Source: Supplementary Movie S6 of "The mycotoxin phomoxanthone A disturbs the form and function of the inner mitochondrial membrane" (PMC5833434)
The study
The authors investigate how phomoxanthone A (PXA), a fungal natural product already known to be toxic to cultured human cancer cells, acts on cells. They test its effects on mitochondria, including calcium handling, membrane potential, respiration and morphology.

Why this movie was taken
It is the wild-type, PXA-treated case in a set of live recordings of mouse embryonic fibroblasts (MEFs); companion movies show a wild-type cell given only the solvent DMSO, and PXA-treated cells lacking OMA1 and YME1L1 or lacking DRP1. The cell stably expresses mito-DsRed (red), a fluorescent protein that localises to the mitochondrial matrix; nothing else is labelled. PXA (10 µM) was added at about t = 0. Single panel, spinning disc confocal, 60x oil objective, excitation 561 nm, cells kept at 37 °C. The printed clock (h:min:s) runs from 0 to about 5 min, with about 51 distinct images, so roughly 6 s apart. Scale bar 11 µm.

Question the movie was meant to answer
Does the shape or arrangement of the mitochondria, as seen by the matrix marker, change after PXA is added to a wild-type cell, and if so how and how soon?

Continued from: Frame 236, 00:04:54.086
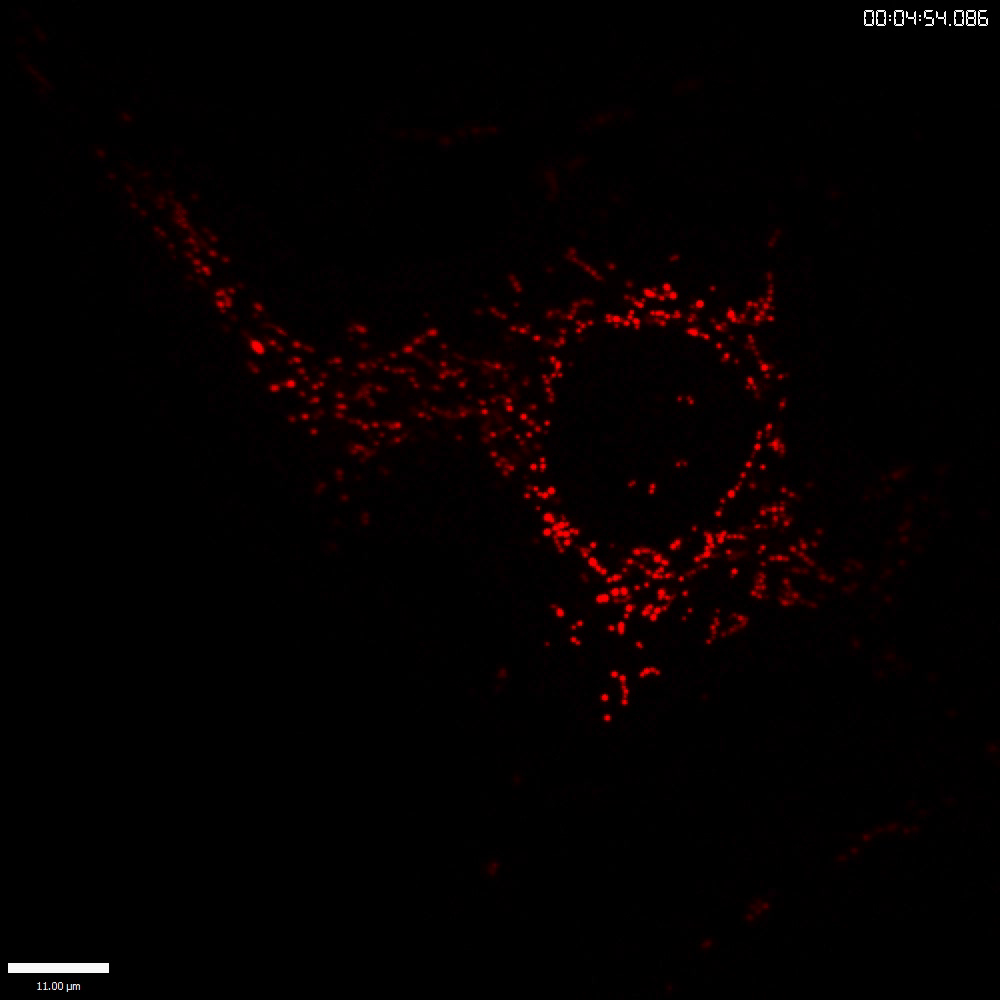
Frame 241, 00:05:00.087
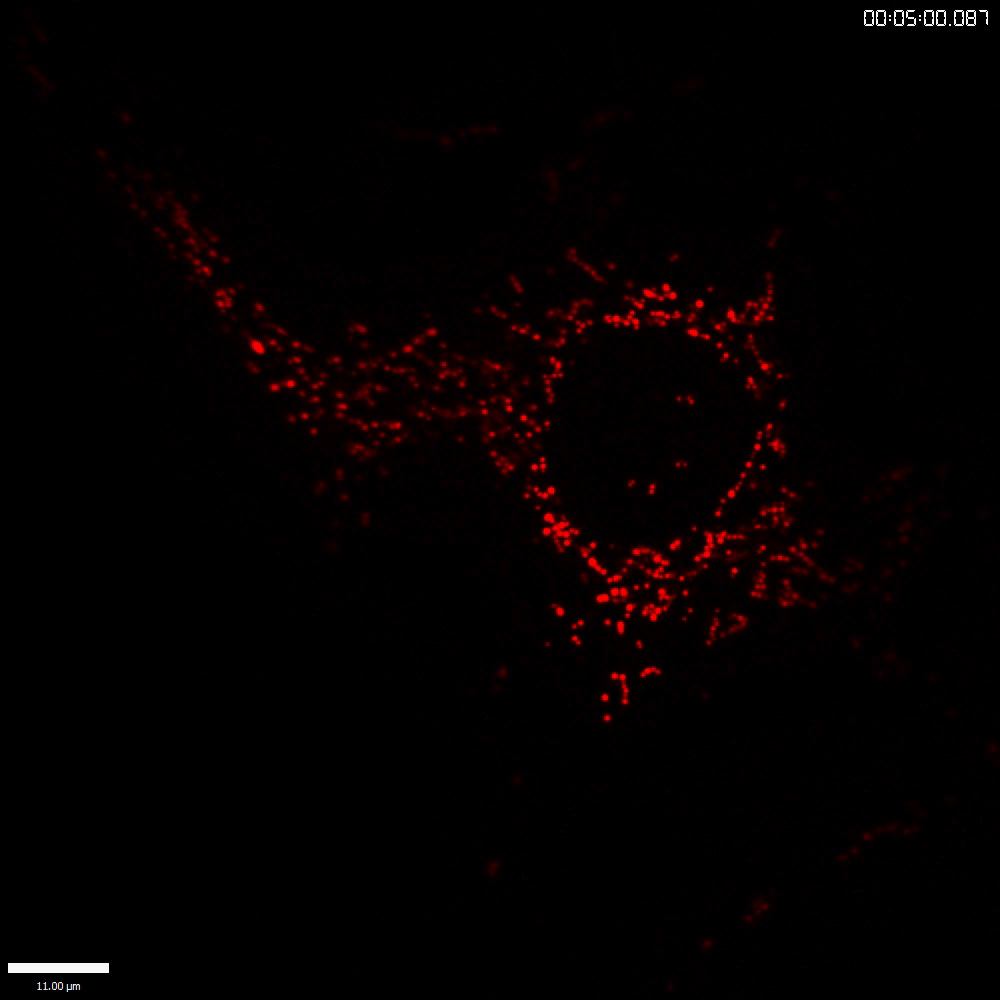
The mitochondria remain fragmented across this last 6 s step, so the recording ends on the plateau reached by about 90 s, with no recovery. The chain along the nuclear edge keeps its order, the paired spots over the nucleus stay separate, and the thick body in the long process remains compact but oval.

Below the nucleus, the small bead that had rested against a larger body moves a further 0.8 µm or so away, while that body hardly moves. Such a local step fits jostling in the cytoplasm or residual transport, and supports some fragments being able to move independently, though an outer-membrane link would be invisible here. The bead that earlier seemed to join the neighbouring chain stays beside it as a distinct spot, so contact has not visibly led to matrix fusion.

For this cell, then, PXA causes fast beading, nearly complete within 90 s, that lasts to 5 min. Whether it needs DRP1 or OMA1 and YME1L1 rests on the companion movies.

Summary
In a resting fibroblast, fusion and fission balance to keep mitochondria as tubules, probably spread along microtubules; mito-DsRed fills their matrix. At 0 s this cell holds thin, partly branched tubules around the nucleus and along a long process. Peripheral filaments turn knobbly by about 12 s after PXA and are rows of beads by 18–30 s; the lower nuclear rim follows by 30–42 s, and between 48 and 72 s so do the tubules between nucleus and process. By about 84 s nearly the whole population is beaded, still tracing the old network.

Many sites constrict almost together, unlike ordinary one-site fission, so the trigger is probably a tubule-wide change at the inner membrane, perhaps ionic. From 90 s to 5 min there is slow coarsening: touching beads merge into oblong bodies and remaining rods shorten, but no tubules are visibly rebuilt. The beads travel little, yet so do the tubules in the solvent film, so slowed transport is not shown. Signal falls by about half, against about 16% under solvent, most in the process and periphery; focus change probably contributes more than bleaching, and matrix leakage is not excluded.

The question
Yes: after PXA, the matrix changes from tubules to chains of round beads. The change starts at about 12 s in the periphery, is widespread at 42 s and is nearly complete by 72–84 s; compare 0:00 with 0:42 and 1:24. Arrangement changes far less, because the beads stay along the original tracks without gathering at the nucleus. Frames from 2:48 to 5:00 show that the state persists.

The movie answers clearly on shape and timing for this one cell, and its companions help with cause. In the solvent film, which appears to show this same cell, the tubules persist for 5 min, so neither DMSO nor imaging alone for that time produces the beads. PXA also beads a cell lacking OMA1 and YME1L1, within about 1–2 min, and a cell lacking DRP1, over about 3–7 min. None of these proteins is therefore strictly required for matrix beading, though with one cell per genotype the slower timing cannot be assigned to their loss. Outer-membrane division cannot be judged here.

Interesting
1. Thin peripheral mitochondria bead some 20–30 s before most of the dense network around the nucleus and in the process. PXA may act sooner there, or branched, crowded tubules may resist. The lag is fairly certain, its cause is not. Test: image calcium or membrane potential together with shape, and vary the direction of PXA delivery.

2. A thick rod in the process never splits into a row of beads; it shortens from about 6 µm at 0:42 to 2.6 µm at 2:48 and 1.7 µm at 5:00, still slightly oval. Thick tubules or bundles may be too wide to pearl and may simply relax into a compact shape. I am moderately sure it is one structure. Test: super-resolution or correlative electron microscopy, relating initial width to outcome.

3. Most beads keep their order for minutes and some touching ones merge, yet two below the nucleus move freely near the end: one jumps about 1.8 µm in 6 s, and another touches a larger body and parts again. Some fragments may remain linked while others are free. Retained order is clear; the jumping bead's identity is probable, not certain. Test: add an outer-membrane marker, and photobleach or photoactivate single beads to check matrix continuity.

